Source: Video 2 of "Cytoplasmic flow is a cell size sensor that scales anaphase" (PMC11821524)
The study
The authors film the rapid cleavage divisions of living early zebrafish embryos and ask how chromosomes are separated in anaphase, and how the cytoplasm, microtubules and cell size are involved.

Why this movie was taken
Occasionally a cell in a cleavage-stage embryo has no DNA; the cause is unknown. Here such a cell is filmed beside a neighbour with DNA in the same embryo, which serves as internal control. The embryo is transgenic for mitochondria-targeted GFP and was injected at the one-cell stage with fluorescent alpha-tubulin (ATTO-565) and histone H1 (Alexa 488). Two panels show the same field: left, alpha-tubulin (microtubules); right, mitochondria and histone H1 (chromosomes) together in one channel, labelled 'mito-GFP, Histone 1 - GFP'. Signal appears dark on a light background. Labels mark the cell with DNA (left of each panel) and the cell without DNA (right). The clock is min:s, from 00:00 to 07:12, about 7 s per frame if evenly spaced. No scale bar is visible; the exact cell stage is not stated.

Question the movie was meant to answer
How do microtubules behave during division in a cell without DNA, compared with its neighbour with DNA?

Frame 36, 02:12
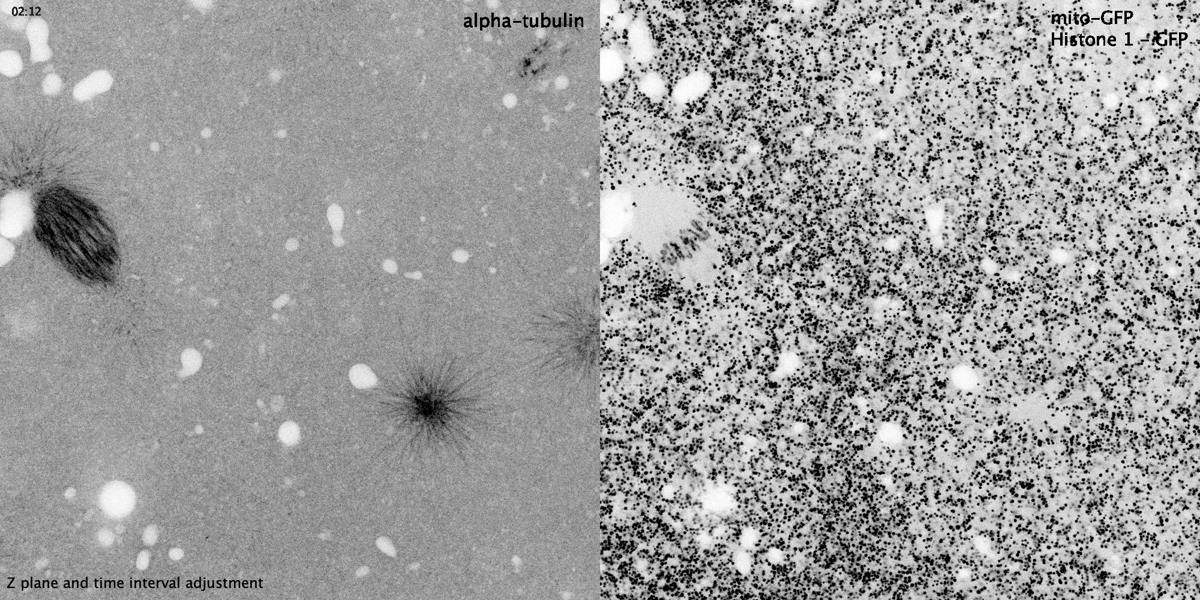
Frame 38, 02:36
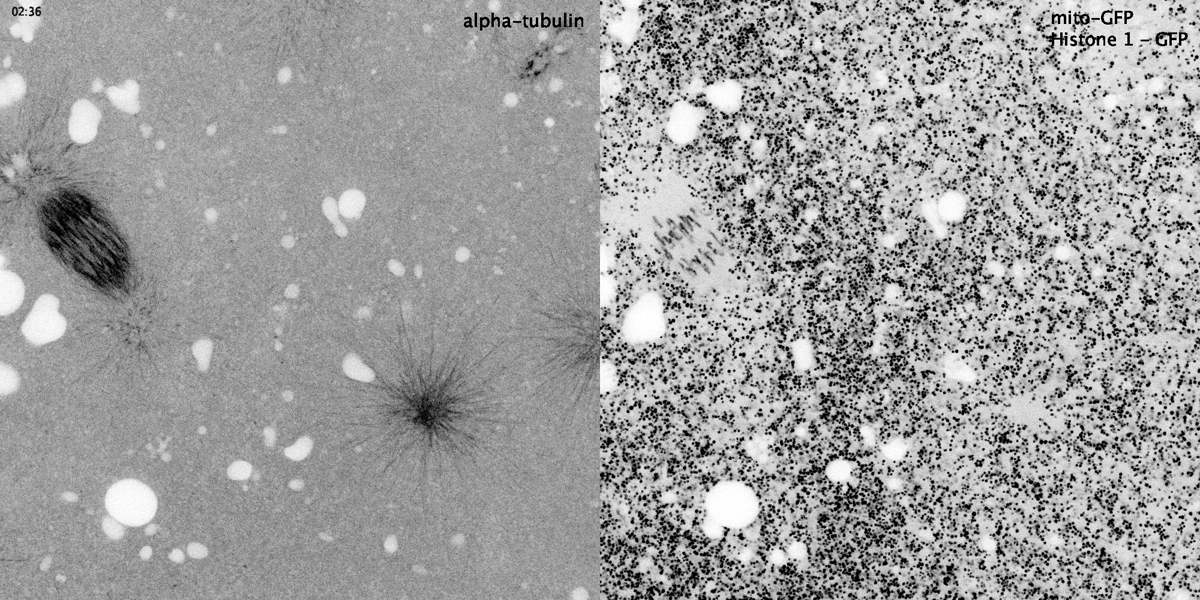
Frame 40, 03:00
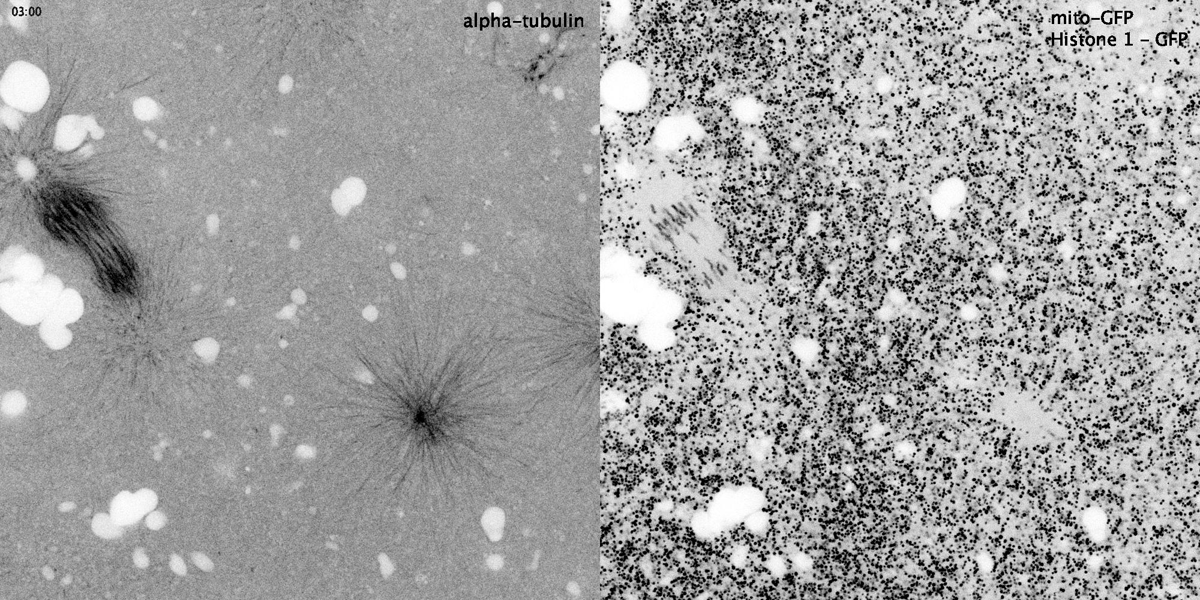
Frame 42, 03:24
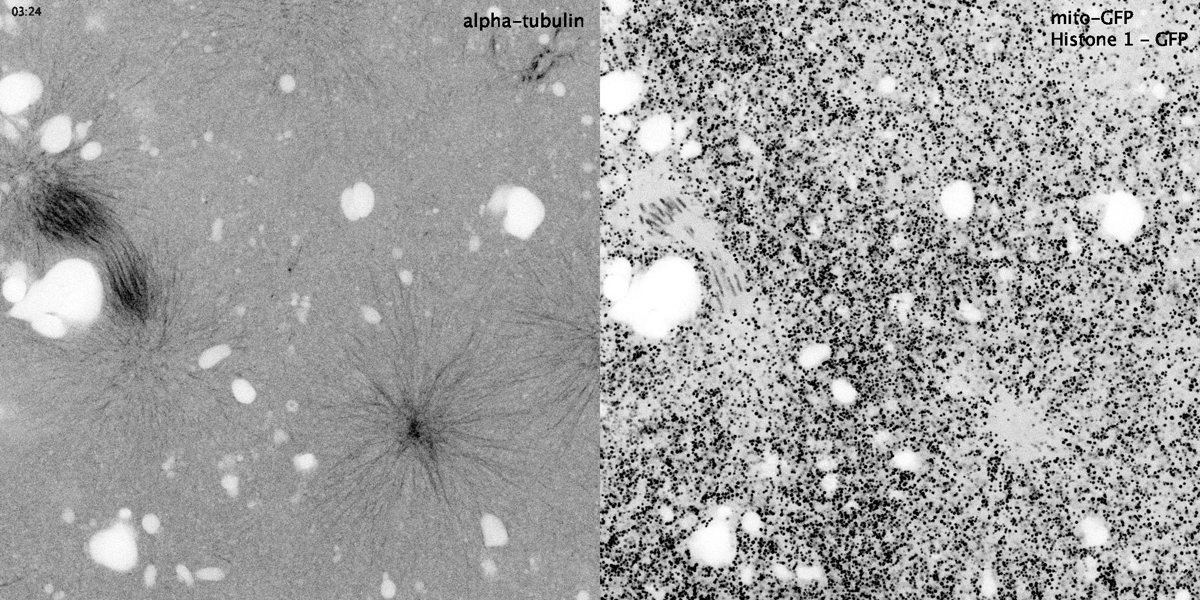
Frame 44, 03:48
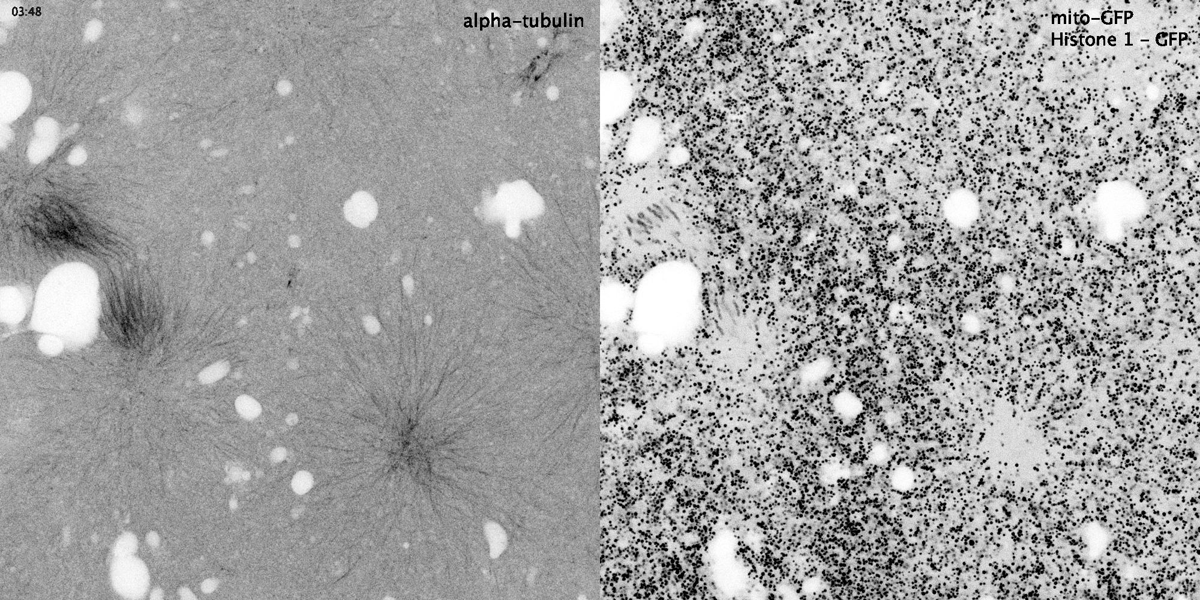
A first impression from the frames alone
Two asters with no chromosomes and no visible spindle between them still move apart at the neighbour's anaphase. Seen: from 02:12 to 04:24 the better-seen DNA-free aster moves away from its partner by roughly a quarter of their starting spacing, while no bundled microtubules join them. The partner's centre is at or beyond the edge of view, so its place is inferred from converging microtubules. The neighbour's poles separate by a similar fraction while they can be followed (to 03:48). Mitochondria and pale granules beyond the moving aster travel outward with it, while cytoplasm between the asters moves little. Inference: the force that spaces the poles in anaphase may come largely from asters and cytoplasm (dynein pulling, cytoplasmic co-movement or repulsion between asters), not from spindle sliding. Spacing barely changed before 02:00, so the movement starts with aster growth and not at a random time.

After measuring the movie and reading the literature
Asters without chromosomes separate as cytoplasm flows
In two filmed zebrafish embryo cells with no DNA and no spindle, the two star-shaped microtubule arrays moved apart by about a fifth of their spacing as they grew, in line with the cytoplasm-driven mechanism the source paper already proposes.

What is not tested comes first. Neither DNA-free cell was filmed in 3D or perturbed, so the force moving the asters is inferred, not shown. What is seen is narrower: in 2 of 2 filmed cells without DNA, two asters with no spindle end further apart than they began.

An occasional cell in a cleaving zebrafish embryo has centrosomes but no chromosomes. Its asters show whether poles need a spindle to separate. In the main movie one aster centre lies at or beyond the frame edge, so I located both by the convergence of their microtubules. Spacing rises from 180 to about 222 pixels between 02:12 and 03:36; a control cutting the visible aster at its own centre shows that the first value may be about 10 pixels short, so the rise is 16-23%. The neighbour's poles rise about 28%, with one pole poorly fixed. In Supplementary Video 3 peak tracking gives about +20%, but all of that comes from the lower aster, the upper one is out of focus, and a second method was too noisy to confirm it.

Other results also weaken the claim. The focal plane and frame interval change exactly at 02:12, where estimated spacing jumps from about 140 to 178 pixels, so the onset is unknown. By 04:24 the aster is becoming a doublet, which inflates the last value. 'No microtubules join them' holds only for dense bundles; the arrays meet in the gap in both movies, so pushing at the interface remains possible. Mitochondria around the moving aster travel only about half as far as it does, and some windows show inward motion, though there is almost no net motion at the midpoint. Uniform drift would not give that pattern, which fits, but does not prove, a cytoplasm-coupled force.

The source paper already makes this argument. It uses these cells to show that flows do not need chromosomes, says asters move towards the poles through dynein cargo drag on asymmetric asters, says the spindle is not used in anaphase B, and models separating asters. Fig. 2f is this movie and Fig. 2g-i the Video 3 cell. Aster velocity is plotted only for cells with DNA. Chromosome-independent, dynein-dependent aster spacing is known from enucleated worm embryos, and frog extract asters separate with their organelles. A later preprint favours actomyosin, and a reviewer noted that cortical actomyosin was not excluded.

The observation holds in a trimmed window; the inference is essentially the paper's own. What is left is a spacing curve from two cells.

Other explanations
Probabilities as main cause, unless noted.
1. Pushing or antiparallel sliding where the asters meet (PRC1/Kif4A-like): 15% main, 40% contributor. For: arrays meet in the gap (frames 40-43; a check, by 02:36). Against: in Video 3 the lower aster drifts outward from about 65-90 s, before visible contact; no dense bundles. The paper's interfacial-force model has no solution with constant equal speeds of separation and growth, which is theory, not a test.
2. Tilt, focus or drift changing the projected distance: 10%. For: Z cut at frame 36; partner at the edge; Video 3's upper aster is out of focus, and only the lower one moves. Against: the rise continues within one plane after the cut (frames 36-43); flow diverges from the midpoint instead of drifting uniformly.
3. Cortical pulling: 5% main, 15% contributor. The paper shows anaphase asters far from the cortex in 8- and 16-cell stages; this embryo is 256-cell, where that was not shown.
4. Bulk or cortical actomyosin: 5% main. Claimed for frog and medaka. Against: flow pattern persists in latrunculin B. A reviewer noted that cortical actomyosin was not excluded by that test.
5. Centrosome splitting read as aster movement: inflates only values after about 03:48.

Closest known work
PMC11821524 (source, opened) is nearest: same cells, same mechanism. Left as new: only the numerical spacing curve in 2 DNA-free cells.
PMC10627822 (opened, passages): enucleated C. elegans; sister centrosomes separate without nucleus or chromosomes, dependent on dynein (cortical plus cytoplasmic). Differs: species, separation after centrosome duplication, no DNA-containing neighbour as a clock.
PMC7759381 (opened, passages): frog extract asters from artificial MTOCs separate with organelles co-moving; cites Wuhr 2010 for dynein-dependent aster movement in zebrafish and frog zygotes and re-analyses zebrafish video. Differs: not a DNA-free embryo cell.
PMC13640693 (opened, passages; preprint): frog extract and medaka, favours actomyosin with a fluidised midplane; says a recent zebrafish mitochondria study interpreted similar flows as dynein-mediated motility (probably the source paper, my inference).
PMC10911390 (abstract only): nucleus-free asters in Drosophila explants.

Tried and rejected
Peak tracking of the main-movie partner: at the frame edge from frame 18; replaced by convergence fitting with bootstrap and half-crop control. Joining spacing across 02:12: rejected, Z cut. Single-window flow sums: replaced by a grid with a mirrored null. Convergence fitting in Video 3: tried as a second method and found unreliable, so the +20% rests on peak tracking with a jumpy upper aster. Searches for the zebrafish futile-cycle and Wuhr 2010 papers returned no open text.

